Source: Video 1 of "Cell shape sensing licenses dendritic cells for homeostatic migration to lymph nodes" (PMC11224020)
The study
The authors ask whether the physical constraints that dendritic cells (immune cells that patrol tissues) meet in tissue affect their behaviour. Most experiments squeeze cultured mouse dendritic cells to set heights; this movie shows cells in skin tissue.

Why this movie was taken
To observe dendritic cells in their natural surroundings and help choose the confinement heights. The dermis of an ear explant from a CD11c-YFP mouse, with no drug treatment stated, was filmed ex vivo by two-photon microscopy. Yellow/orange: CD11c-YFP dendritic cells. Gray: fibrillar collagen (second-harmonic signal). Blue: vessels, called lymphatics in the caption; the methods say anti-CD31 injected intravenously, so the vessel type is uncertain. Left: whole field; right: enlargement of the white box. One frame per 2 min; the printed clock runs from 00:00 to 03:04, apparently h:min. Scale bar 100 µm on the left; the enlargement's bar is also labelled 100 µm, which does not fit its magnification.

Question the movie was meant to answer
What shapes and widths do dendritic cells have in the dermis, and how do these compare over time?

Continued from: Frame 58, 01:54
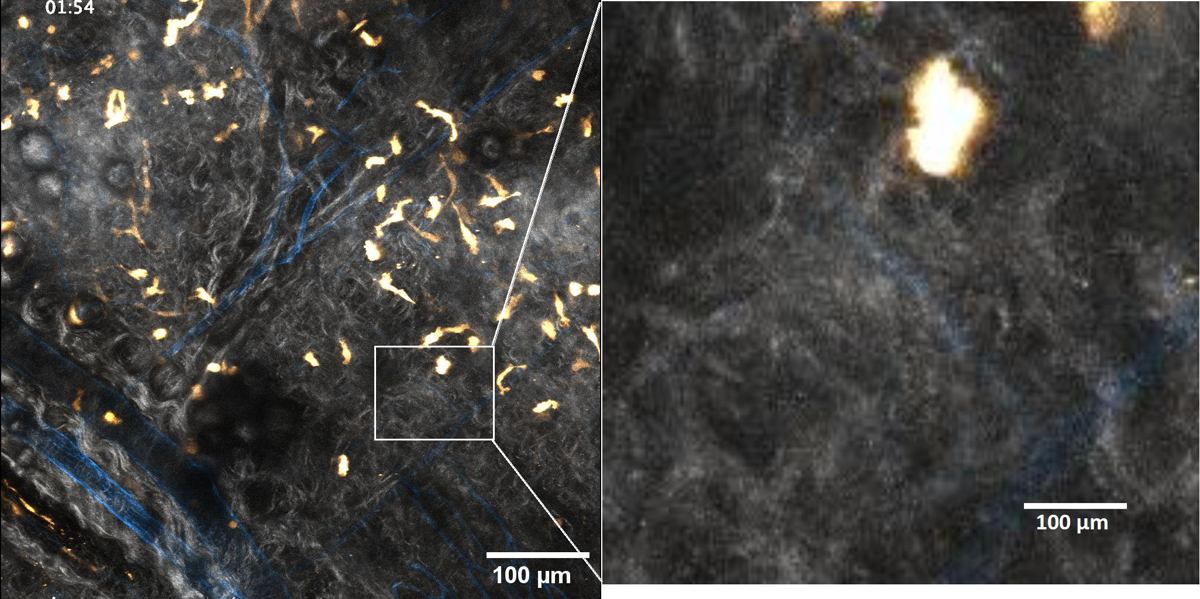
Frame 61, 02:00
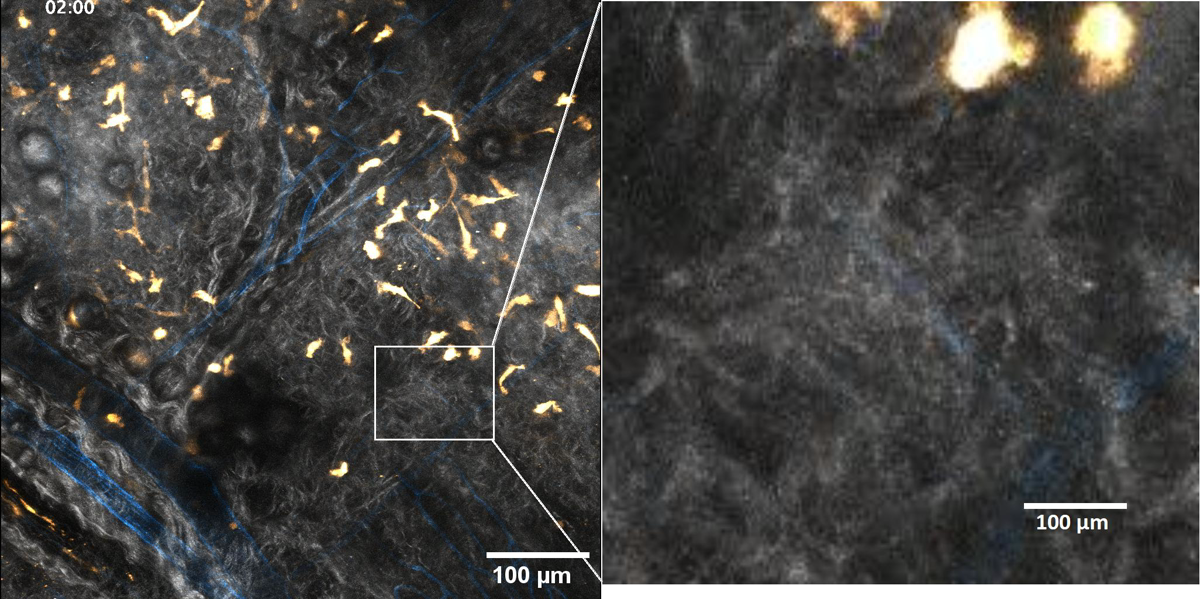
The boxed dendritic cell turns its winning front into a sustained step, with the rear now doing most of the catching up. At 01:56 the front has gained about 3 µm while the back barely moves but tapers. The trailing edge then advances about 7 µm by 01:58 and 5 µm by 02:00, and the centre shifts roughly 13 µm in all, farther from the fine CD31-positive branch. Rear tapering followed by a quick, tailless advance fits actomyosin contraction on weak adhesions.

The cell shortens from about 22 to 18 µm with an 11–13 µm body, although the box edge may clip its front. By 02:00 a small lobe opens sideways toward another YFP-positive cell entering the box, but a gap of about 7 µm remains, so this is not evidence of contact.

The arched cell just outside the box draws in to roughly half its 50 µm span, or part of it leaves the plane. The neighbour below shortens and shifts only 5–6 µm, pausing its run, and the looped cell loses its clear central gap.

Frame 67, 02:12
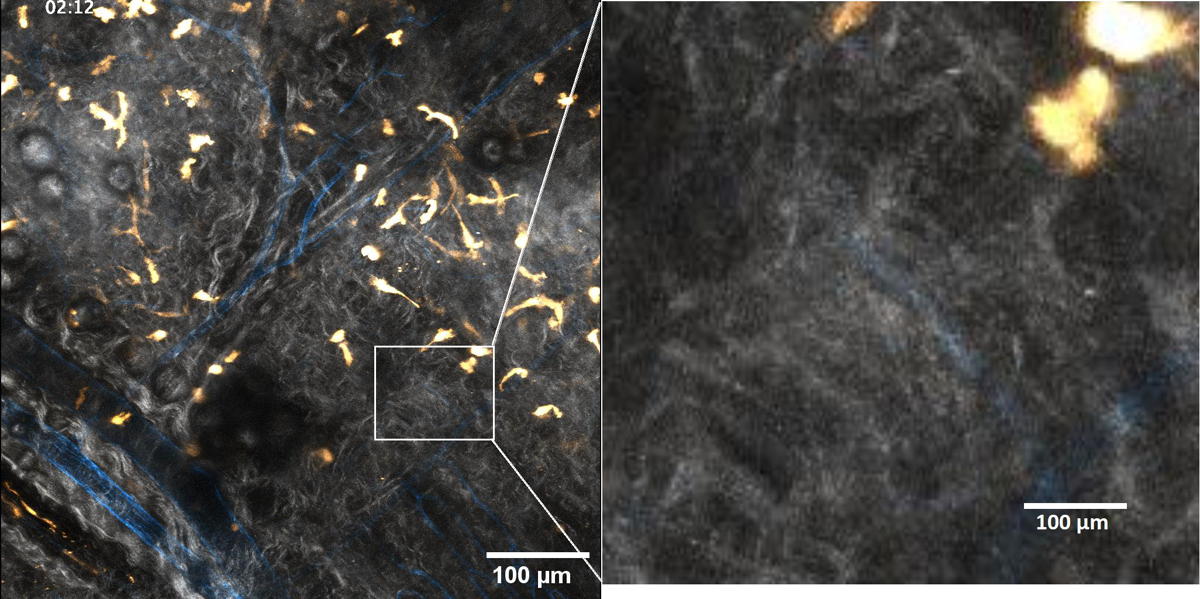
The boxed dendritic cell turns its sideways lobe into a new run and meets another YFP-positive cell without either stopping. The lobe seen at 02:00 reaches that cell in projection by 02:04; the two stay apposed to about 02:10 while the boxed cell slides past, covering about 28 µm in 12 minutes, and by 02:12 a dark gap of 2–3 µm has opened. The apposition could be true contact, perhaps along a shared gap, or overlap at slightly different depths; saturation would hide a narrow separation.

The entering cell advances front-first. A dim arm about 5–6 µm wide extends by 02:04 and forks by 02:08. By 02:10 a necked, roughly 8 µm rear knob remains behind two lobes, then one lobe brightens and fills by 02:12. Branched actin probably opens these fronts, and contraction pushes cytoplasm through the neck; where the nucleus lies is unknown.

The boxed cell's visible body stays roughly 10 µm thick, although the box clips it. The neighbour below turns back about 20 µm and dims, perhaps leaving the plane.

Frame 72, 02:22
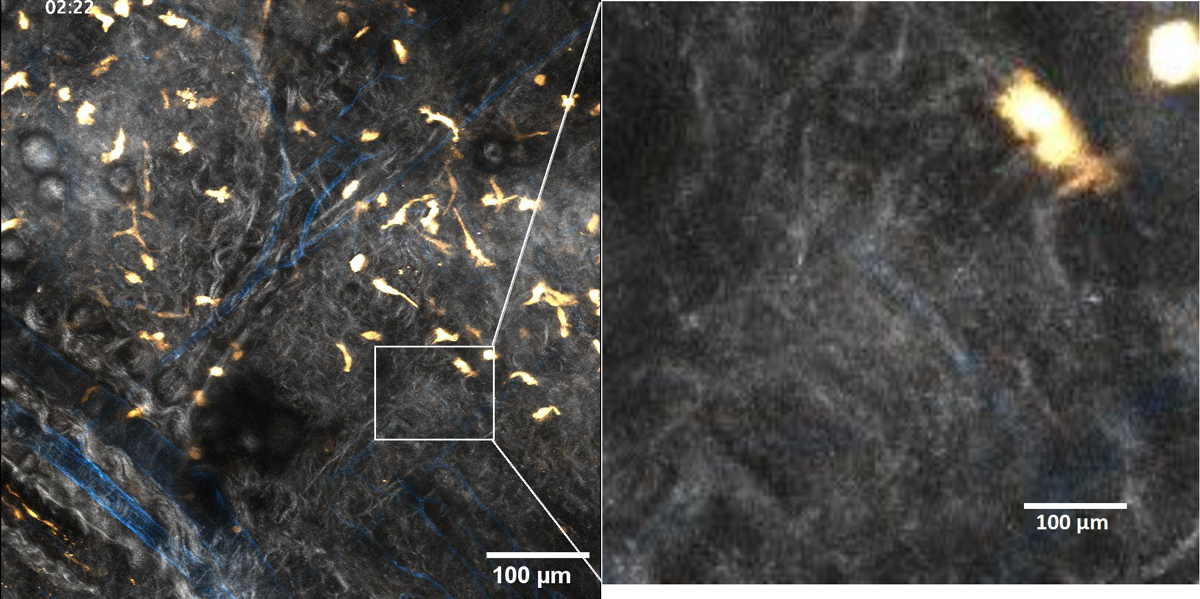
The two dendritic cells part, and the entering cell stops travelling to stretch in place. The gap between them reaches 4–5 µm by 02:14 and about 15 µm by 02:22, so their apposition was temporary. The originally boxed cell ends its run as a smooth, compact cell about 14 by 11 µm at 02:18, then edges across the box border; losing its protrusions probably means it has lost polarity for now.

The entering cell absorbs its rear knob by 02:16, turning from three lobes into a spindle about 22 by 11 µm by 02:18. The end away from its partner bends sideways at 02:20 and straightens by 02:22, while the opposite end flattens into a dim, splayed foot beside a collagen-poor patch. Its centre shifts only about 5 µm, so the ends may be competing fronts. The foot could be a new branched-actin front or a thinning, retracting rear.

The dim cell beside the dark rounded structure, apparently the neighbour below, fades to a faint patch by 02:16 that lingers in place to 02:22, supporting a move below or above the imaging plane rather than travel out of the area.

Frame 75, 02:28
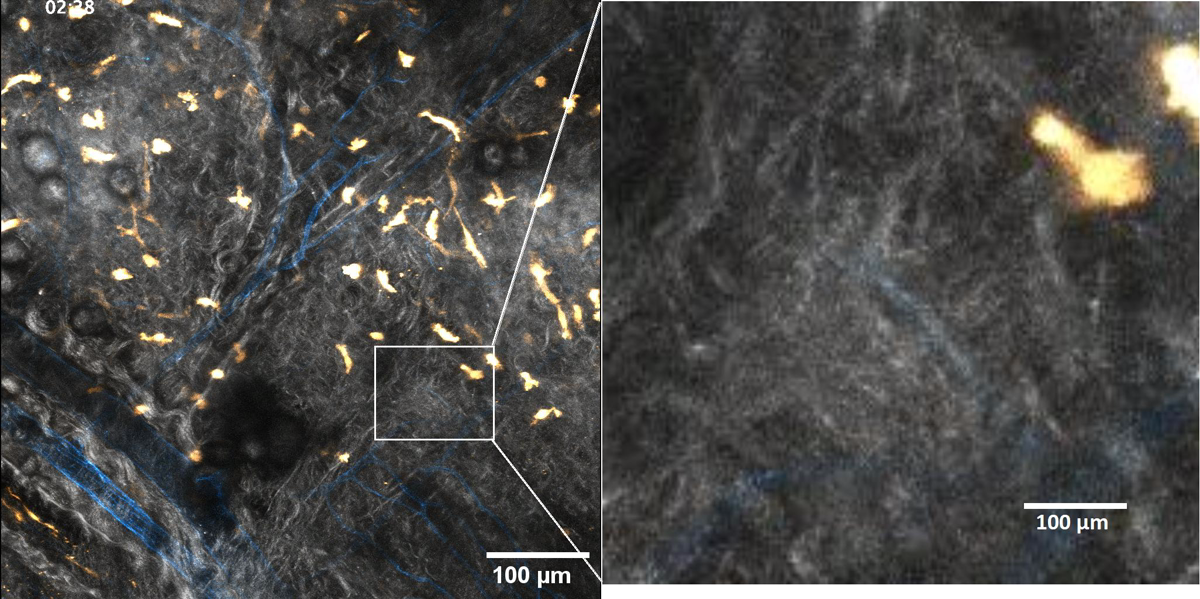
The entering dendritic cell resolves its stretch into an advance, and the dim splayed foot proves to be its new front: it fills by 02:24–02:26 while the opposite end moves in by about 6 µm. That end then holds nearly still, leaving a tapered rear. Front-edge choice continues, as a spur near a collagen strand is absorbed and one on the other flank opens by 02:26, then merges by 02:28. Branched actin probably spreads this edge, with contraction pushing cytoplasm forward.

The cell's centre moves about 10 µm, mostly before 02:24, but the tissue itself shifts by 2–3 µm and changes focus between 02:22 and 02:26, so the cell's own advance is nearer 8 µm and part of the brightening may be optical. It is now a club: a 6 µm knob and neck behind a front about 9 µm thick, no broader than its earlier spindle, beside the collagen-poor patch. Open space at that patch has therefore not visibly let it widen.

The rounded former partner extends a protrusion by 02:26, so its loss of polarity was brief. A small YFP-positive cell brightens beside the faint patch near the dark rounded structure, perhaps the earlier neighbour returning to the plane, helped by the focal shift.

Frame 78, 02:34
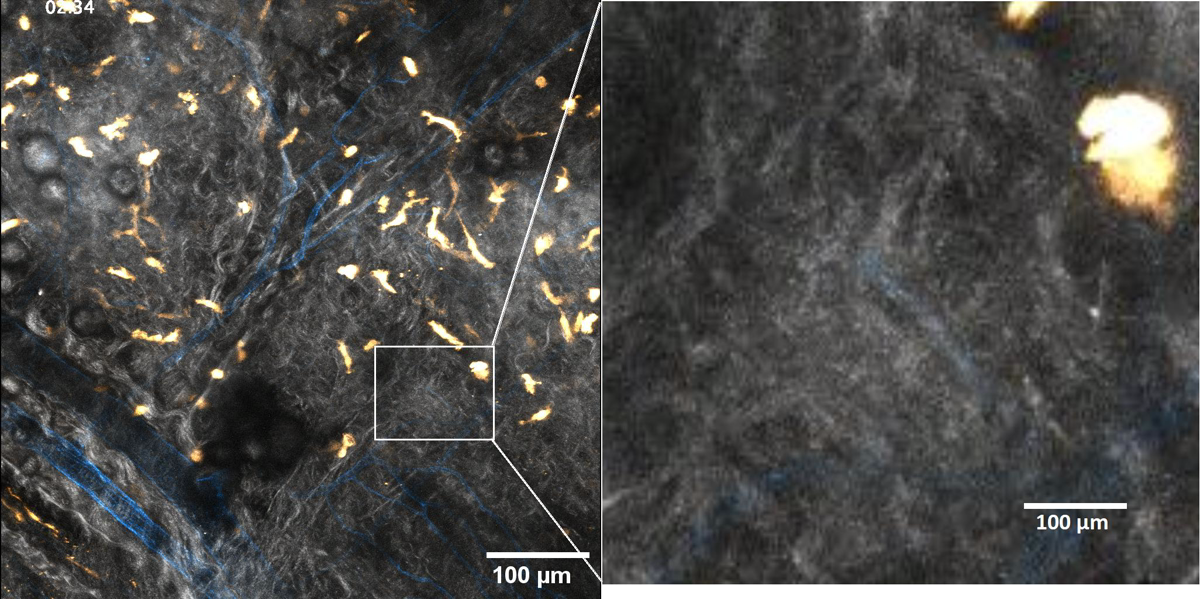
The two dendritic cells meet again, this time by actively extending toward each other. By 02:30 a dim, mottled bridge about 5 µm wide spans their gap; which cell built it is unclear. The former partner then pushes a bright lobe back into the box by 02:32, enclosing a small gap, and its body follows by 02:34, advancing about 14 µm. Branched actin probably builds the bridge and lobe, with contraction bringing the body behind.

The entering cell meanwhile absorbs its rear knob and compacts beside the collagen-poor patch rather than crossing it. The pair now spans roughly 22 by 18 µm, each cell about 14–17 µm long and only 9–10 µm thick across the line of contact, so they lie flattened side by side. The brightness step between them may mean that their cytoplasm has not mixed, but cells at different depths would look the same, so contact and overlap remain indistinguishable.

Elsewhere, the spindle-shaped cell above lengthens until its tip enters the box, and the small cell near the dark rounded structure enlarges into two lobes, supporting its return to the plane.

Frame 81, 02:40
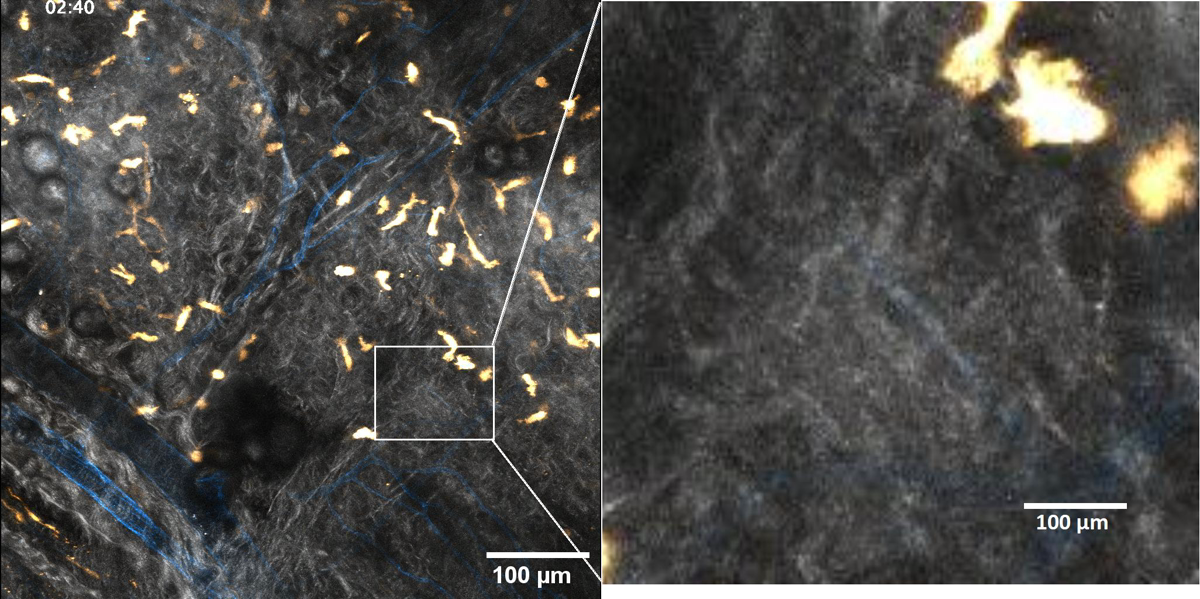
The two paired dendritic cells separate again, mainly because the brighter one migrates away. At 02:36 it is a compact block about 15 by 10 µm, by 02:38 it elongates to about 23 by 10 µm with a notched leading edge, and by 02:40 it is a ragged body about 21 by 14 µm, displaced some 15 µm. The dimmer cell shifts about 5 µm, mostly by 02:36, and stays blunt near the box border. A dark gap opens by 02:38 and reaches about 7 µm, so the apposition was brief; each keeps its brightness, which fits separate cytoplasm but also different depths. Branched actin probably opens the notched edge, with contraction bringing the body along; the ragged, spread front now makes the cell broad even though it is long.

The spindle-shaped cell above pushes roughly 14 µm into the box, its rear following. By 02:40 a 5–6 µm neck precedes a 9–10 µm lobe, almost touching the brighter cell. Attraction or a shared path could explain their approach.

The two-lobed cell near the dark rounded structure elongates and runs about 20 µm to the box corner, so this explant still supports brisk migration.

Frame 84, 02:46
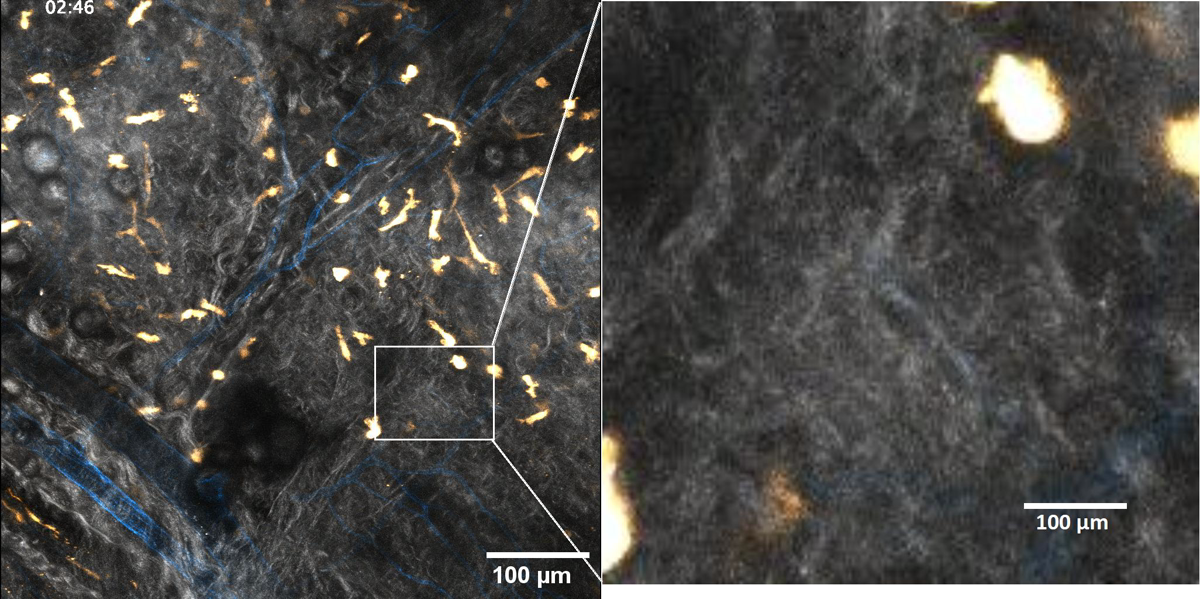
The near-meeting between the spindle-shaped dendritic cell and the brighter boxed cell ends because the spindle-shaped cell withdraws. Its tip draws back about 10 µm by 02:42 and is almost out of the box by 02:44, while its body stays just outside, so its entry was probably another exploratory front. The brighter cell instead keeps edging forward by about 5 µm toward the space just vacated: its rear catches up by some 8 µm, its ragged edge smooths and it shortens to about 18 by 13 µm, as expected if contraction draws in the rear behind a spent front. A small spur on its leading flank shows that probing continues.

The dimmer former partner stretches away from the pair by 02:42 and crosses the border, shifting some 9 µm. It also brightens slightly as it goes, so focal depth probably affects its signal.

The runner at the box corner turns upright into a form about 23 by 12 µm, probably selecting a new front. A dim YFP-positive patch, 8–9 µm wide, gradually appears nearby, probably a cell or process rising into focus, although a slight focal shift could contribute.

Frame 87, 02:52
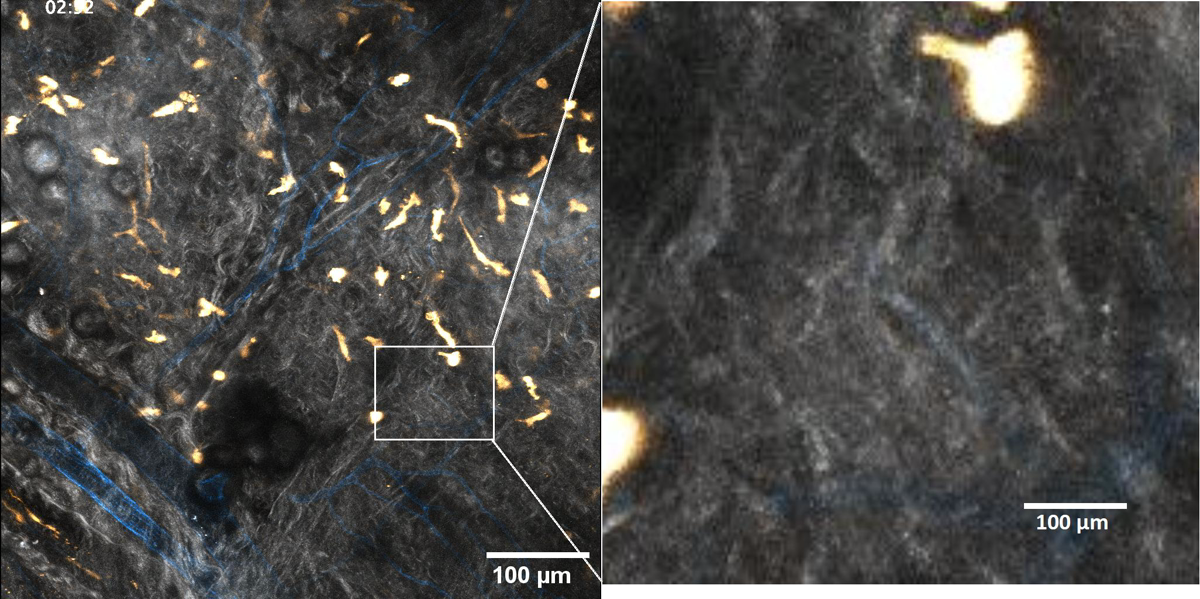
The brighter boxed dendritic cell and the spindle-shaped cell above resume their meeting, so the withdrawal at 02:46 was not its end. By 02:48 the boxed cell extends a front while its rounded end holds, and the spindle's tip re-enters until the two abut or overlap. A narrow dark gap reappears by 02:50 and widens to about 3 µm, again making the encounter brief.

The boxed cell then turns its front sideways. By 02:52 a finger about 4 µm wide and 10 µm long leaves a body near 13 µm across, whose rounded end has followed by some 6 µm. Branched actin probably opens the front and contraction brings up the rear; the finger can enter gaps the bulky body need not yet fit.

The former partner moves about 12 µm farther off. The corner runner shifts roughly 10 µm and compacts to about 13–15 µm, again broad when short. The dim patch fades away, so it was probably only transiently in focus.

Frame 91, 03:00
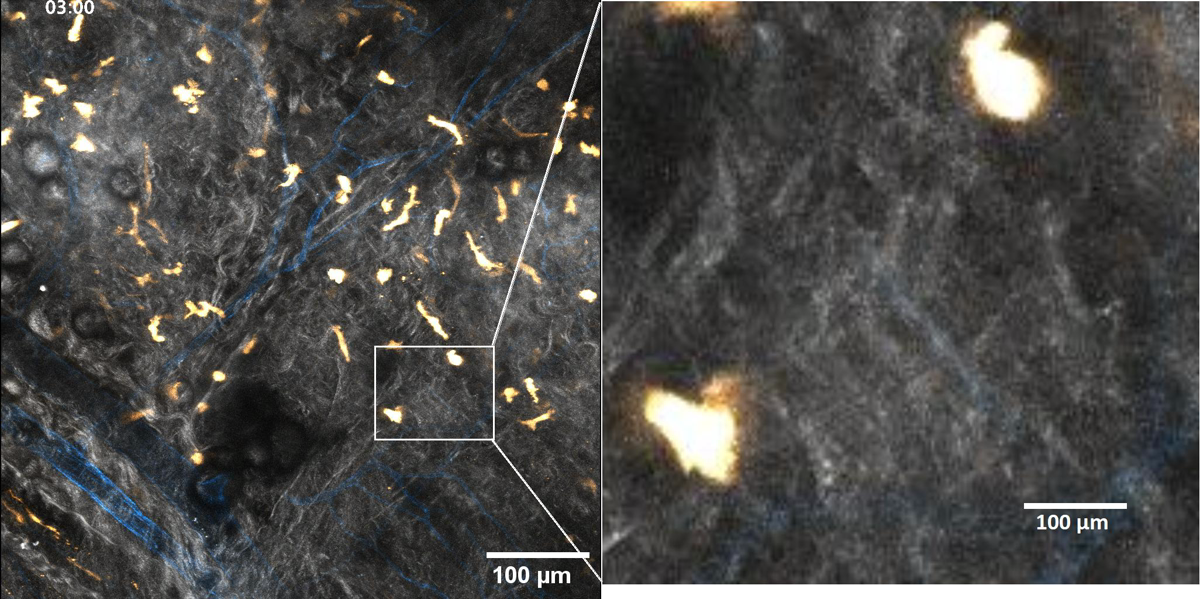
The brighter boxed dendritic cell invests in its finger, then abandons it. The finger thickens to about 6 µm by 02:54, and by 02:58 it has merged into a spindle about 23 by 10 µm, so bulky contents could enter that path. By 03:00 the cell has pulled back to about 19 by 13 µm with a short knob, almost where it began. The spindle-shaped cell above withdraws and stays out, so their meeting ends.

The corner runner instead commits. A dim, ragged front enters by 02:54, brightens as it fills by 02:56, and the rear follows by 02:58, leaving a hooked cell around a notch. The cell advances about 16–18 µm overall, consistent with branched-actin extension followed by contraction. By 03:00 a body 11–12 µm wide bears a new dim spur.

Farther from the box, a cell about 70 µm long shortens to roughly 50 µm, its thin end recoiling some 12 µm between 02:54 and 02:56, probably by adhesion release. Very elongated shapes are therefore not necessarily fixed.

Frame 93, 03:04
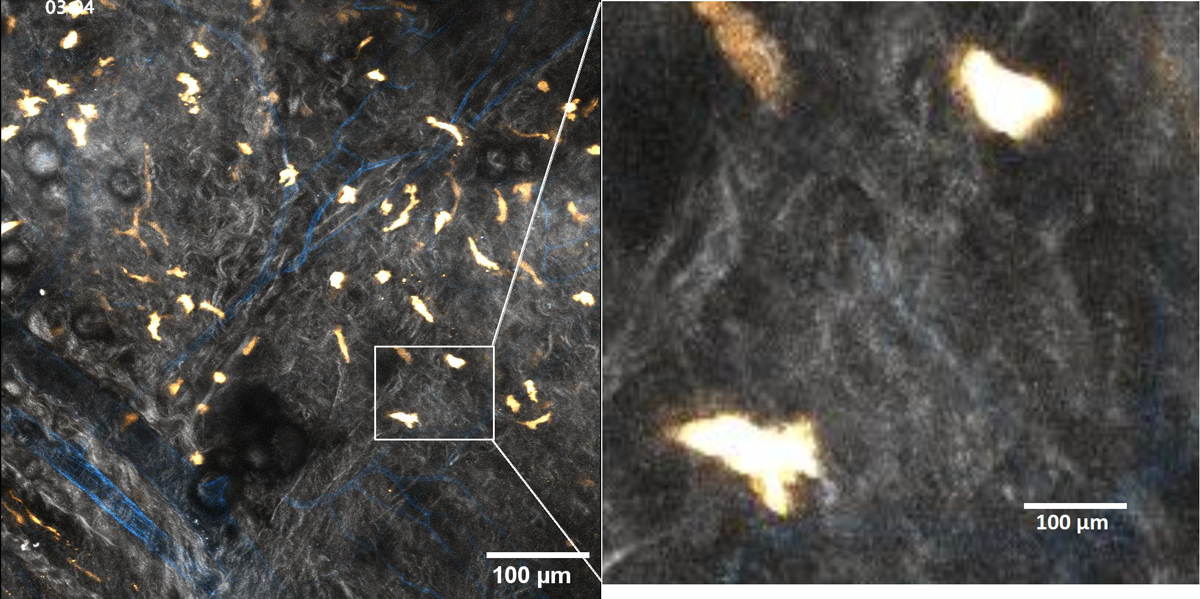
The corner runner continues its committed run, recycling fronts as it goes. By 03:02 the dim spur has filled and a second lobe opens nearby, leaving a rounded rear lobe behind a cleft. By 03:04 the leading side has gained about 16 µm and the rear only 5 µm, leaving a tapered back and a forked front. The cell is now about 29 µm long, with a 10–12 µm body and a 6 µm side prong, as if branched actin were outpacing rear contraction.

The brighter boxed cell becomes two-lobed at 03:02, then turns into an oblique form about 21 by 12 µm, shifting little. The spindle-shaped cell shortens farther away. A different, dim process 7–8 µm wide enters the box, although a focal shift may help reveal it.

Over three hours, followed cells cycle between compact bodies mostly 10–13 µm across and elongated ones mostly 8–10 µm, with arms and necks of 4–6 µm and tails near 2 µm; a ragged or side-lobed cell can be both long and broad. These in-plane widths only approximate the heights sought for confinement.

